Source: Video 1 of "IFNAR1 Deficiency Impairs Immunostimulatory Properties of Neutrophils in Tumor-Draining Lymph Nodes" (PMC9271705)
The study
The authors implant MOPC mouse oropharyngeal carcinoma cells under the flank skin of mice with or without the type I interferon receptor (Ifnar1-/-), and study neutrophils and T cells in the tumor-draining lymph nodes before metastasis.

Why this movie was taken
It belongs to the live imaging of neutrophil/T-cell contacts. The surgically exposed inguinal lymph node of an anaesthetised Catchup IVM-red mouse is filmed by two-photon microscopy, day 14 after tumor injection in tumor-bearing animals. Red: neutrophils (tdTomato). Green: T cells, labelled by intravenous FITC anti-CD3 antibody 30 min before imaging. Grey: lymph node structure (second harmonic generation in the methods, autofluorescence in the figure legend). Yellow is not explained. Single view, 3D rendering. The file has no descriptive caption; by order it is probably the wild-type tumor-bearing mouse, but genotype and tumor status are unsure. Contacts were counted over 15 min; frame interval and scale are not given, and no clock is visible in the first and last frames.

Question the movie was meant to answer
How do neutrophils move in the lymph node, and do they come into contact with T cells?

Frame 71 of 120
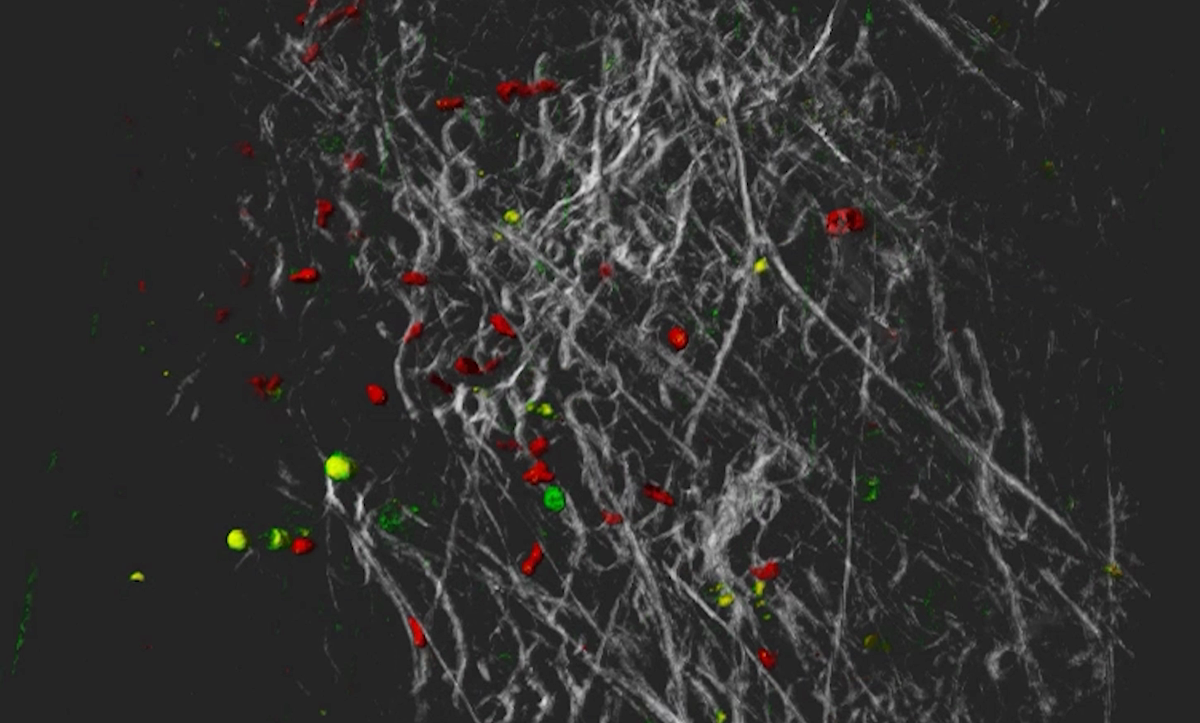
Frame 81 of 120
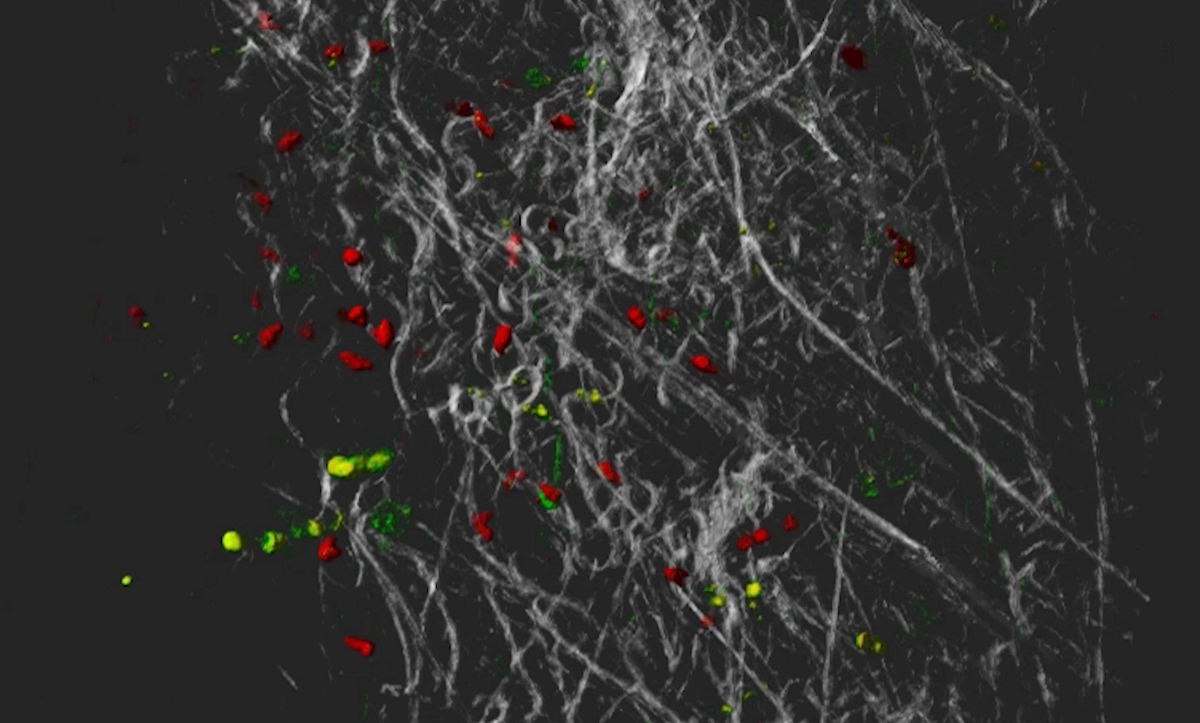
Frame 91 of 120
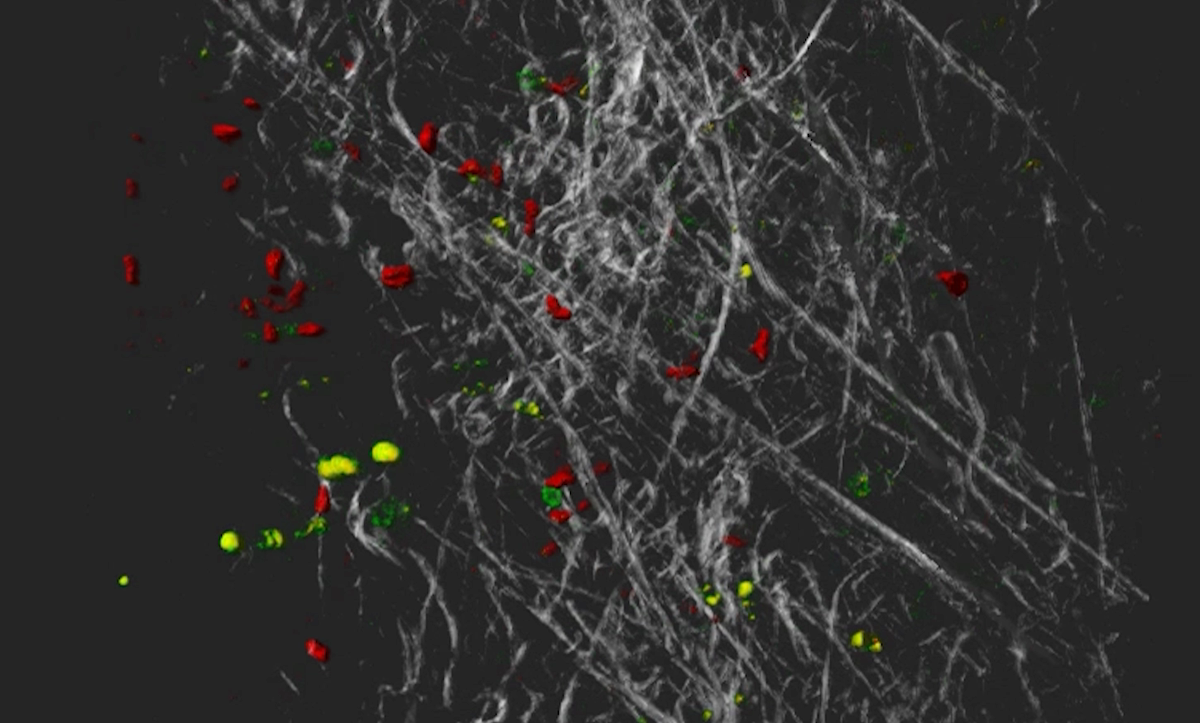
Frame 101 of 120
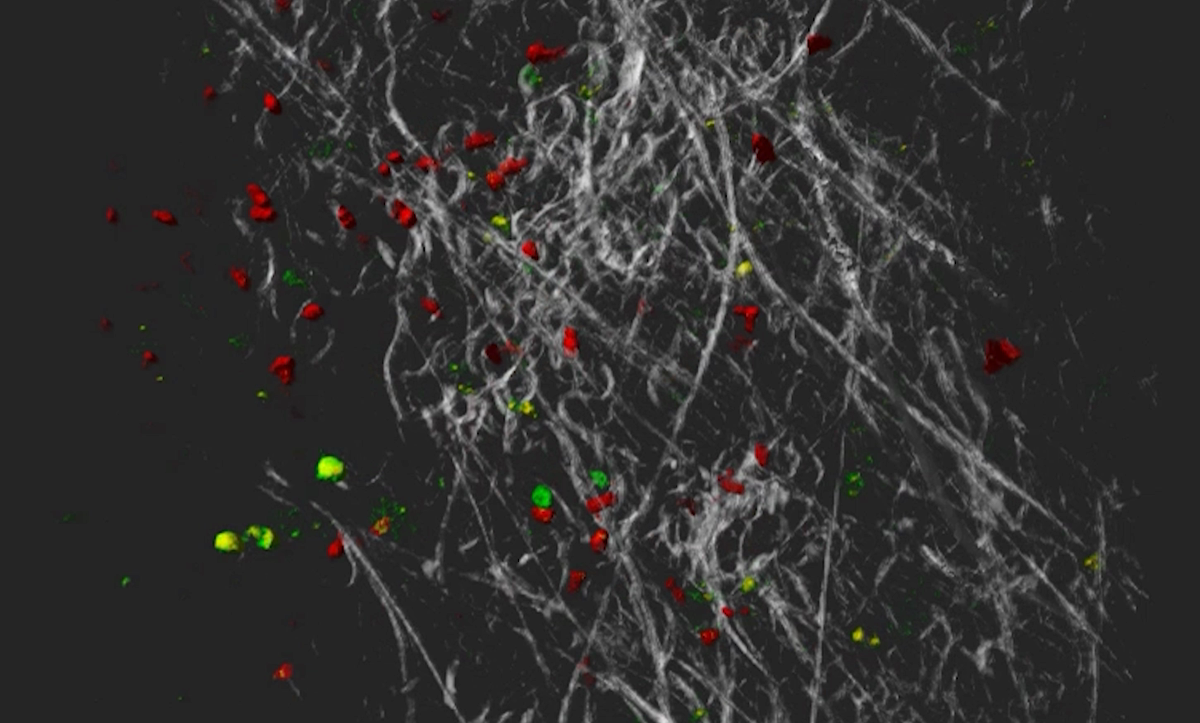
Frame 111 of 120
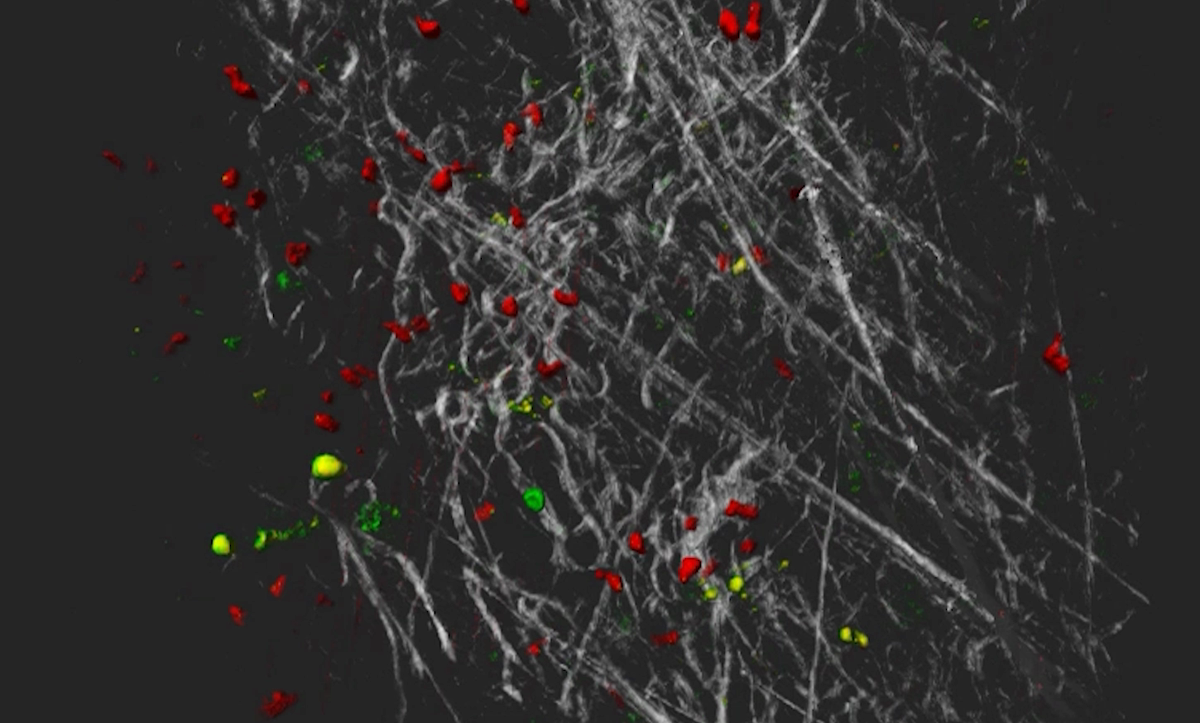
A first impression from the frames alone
A large, dim tdTomato body travels steadily outward through the sparse fibres for six views. The frames show an unusually large, dim tdTomato body, briefly two-lobed at frame 71. It appears a little farther from the crowded collagen in every view, by roughly similar steps, with a sideways shift near frame 101. The isolated anti-CD3-positive cell stays almost fixed or drifts slightly the other way, so tissue drift does not explain the movement. The notes did not follow this body. If it is one object, it moves with far more directional persistence than neutrophils that linger near the T cell candidate. It could be a neutrophil pair travelling together, a large neutrophil-derived or neutrophil-laden cell, or a neutrophil following fibres or a lymphatic out of the crowded zone. Its identity across the jumps is inferred, but few other tdTomato cells lie nearby, which makes matching safer here than elsewhere.

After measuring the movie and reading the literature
One neutrophil-like cell crosses the node fairly straight
In a live lymph-node movie, one fairly large red neutrophil-labelled body appears farther along in one general direction in six of six successive views, about 120 micrometres in all, while the tissue barely moves; most likely this is an ordinary crawling neutrophil or two close together.

The red label marks neutrophils in the exposed lymph node of a mouse in a tumor study. The question was whether one unusually large, dim red body really travels outward through the sparse fibres, and whether that is more than a neutrophil crawling.

First, the limits. The file is twelve views, each held for ten frames, so the track is one body at six positions. Identity between views cannot be proved. A search for forward chains of large red objects finds this one more often than shuffled view order does under strict settings (P=0.015 at 500 px; P<=0.015 at 600 px), but not when size or step limits are loosened (P=0.25 or more in several settings). Settings were chosen after seeing the track.

What is seen: in six of six views a large red body lies in the zone, farther right each time. Net shift is 291 px, straightness 0.86. Collagen drifts 18 px the other way and the isolated CD3+ cell 24 px the other way. In five of five steps only one red object lies within 100 px of the last position. The path bends by up to 58 degrees, so it is not a straight march.

Its size and dimness are less remarkable. It is the largest red object in three of six views; other single or touching neutrophils are as large. It is bright in some views and dark in others, as 3D shading can give. One cell or two cannot be resolved. Four of five steps cross the local fibre direction, so fibre following is not supported. Vessel, lymphatic and cell-identity readings are untested, as is the claim that it outpaces other neutrophils.

All five figures and the supplement text were examined. The source paper counts contacts and reports no neutrophil speed or direction. Fig. 4B shows the same field, labelled Ifnar1-/- with tumor, so this is probably not the wild-type animal. Its bar gives about 125 um net. If twelve views span 15 min, an assumption, speed is about 24 um/min. The authors' arrowed neutrophil moves about 15 um/min by my reading.

The nearest opened paper, PMC6881817, already describes directed node neutrophils at 6-25 um/min; resting ones average 5.8 um/min. What is left as new is a single example in a tumor-draining node. Video 2 is too crowded for a repeat.

Verdict: the displacement is real; a special large cell or exit route is not established. Ordinary directed crawling is the simplest account.

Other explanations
1. Different neutrophils at successive positions (about 30%). For: long gaps, outline changes every view, red objects rise from 26 to 49, chain test depends on settings. Against: one candidate within 100 px in 5 of 5 steps.
2. Two neutrophils together (about 30%, overlaps the best explanation). For: area, two-part look at TP8 and TP12, loose piece at TP7. Against: compact at TP9-10; no nuclear label.
3. Large neutrophil-derived or neutrophil-laden phagocyte (about 5%). For: size; yellow-green specks inside in 1 of 6 views (TP9). Against: the other 5 views, and area falls to about 615 px at TP9-10. Untested by any marker.
4. Following fibres (about 10%). Against: 4 of 5 steps lie 52-82 degrees off the dominant local 2D fibre direction; 1 of 5 lies within 11 degrees (coarse, coherence 0.24-0.43, no depth).
5. Lymphatic or vessel transport (about 10%). No vessel label, so untested. Free flow would not be expected to leave a cell in view over six views (inference); crawling inside a sinus is not excluded.
6. Drift or rendering artefact (under 3% for the motion): drift has the opposite sign. Dimness and apparent size may be shading and projection. A display or acquisition change between TP4 and TP5 (noise 2.6 to 0.9) precedes the track.

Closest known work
Nearest: PMC6881817 (opened), neutrophils in vaccinated mouse popliteal nodes, with 'directed' tracks of 6-25 um/min, straightness 0.3-1 over 500 s, and swarms as large volumes. Same: directed neutrophil movement inside a node. Left as new: only one example in a tumor-draining, probably Ifnar1-/-, inguinal node.
PMC6754587 (opened): resting node neutrophils crawl randomly at mean 5.8 um/min and enter by vessels and lymphatics; slower, no tumor.
PMC8231499 (opened): lymph-delivered neutrophils in subcapsular and medullary sinuses, random migration in the medulla.
PMC4401519 (opened): neutrophils in inguinal nodes after S. aureus; no speed passage found with my terms.
PMC7220926 (abstract only): neutrophil pairs at capillary bifurcations; different setting.
PMC9271705: source paper, no motility analysis.

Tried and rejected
Tissue drift as the cause: rejected, opposite sign and too small. Fibre following: not supported in 4 of 5 steps. Chains of red objects of ordinary size: uninformative, 96 against 49 by shuffling, P=0.07. Looser chain settings: mostly not significant. Repeat in Video 2: too crowded. First masks for the isolated CD3+ cell failed in later views; a relative threshold found a peak in all 12, with a partial mask at TP9. Exact timing from the Fig. 4B clock: panels not matched to views. A check crashed before its drift step; rerun as a check.

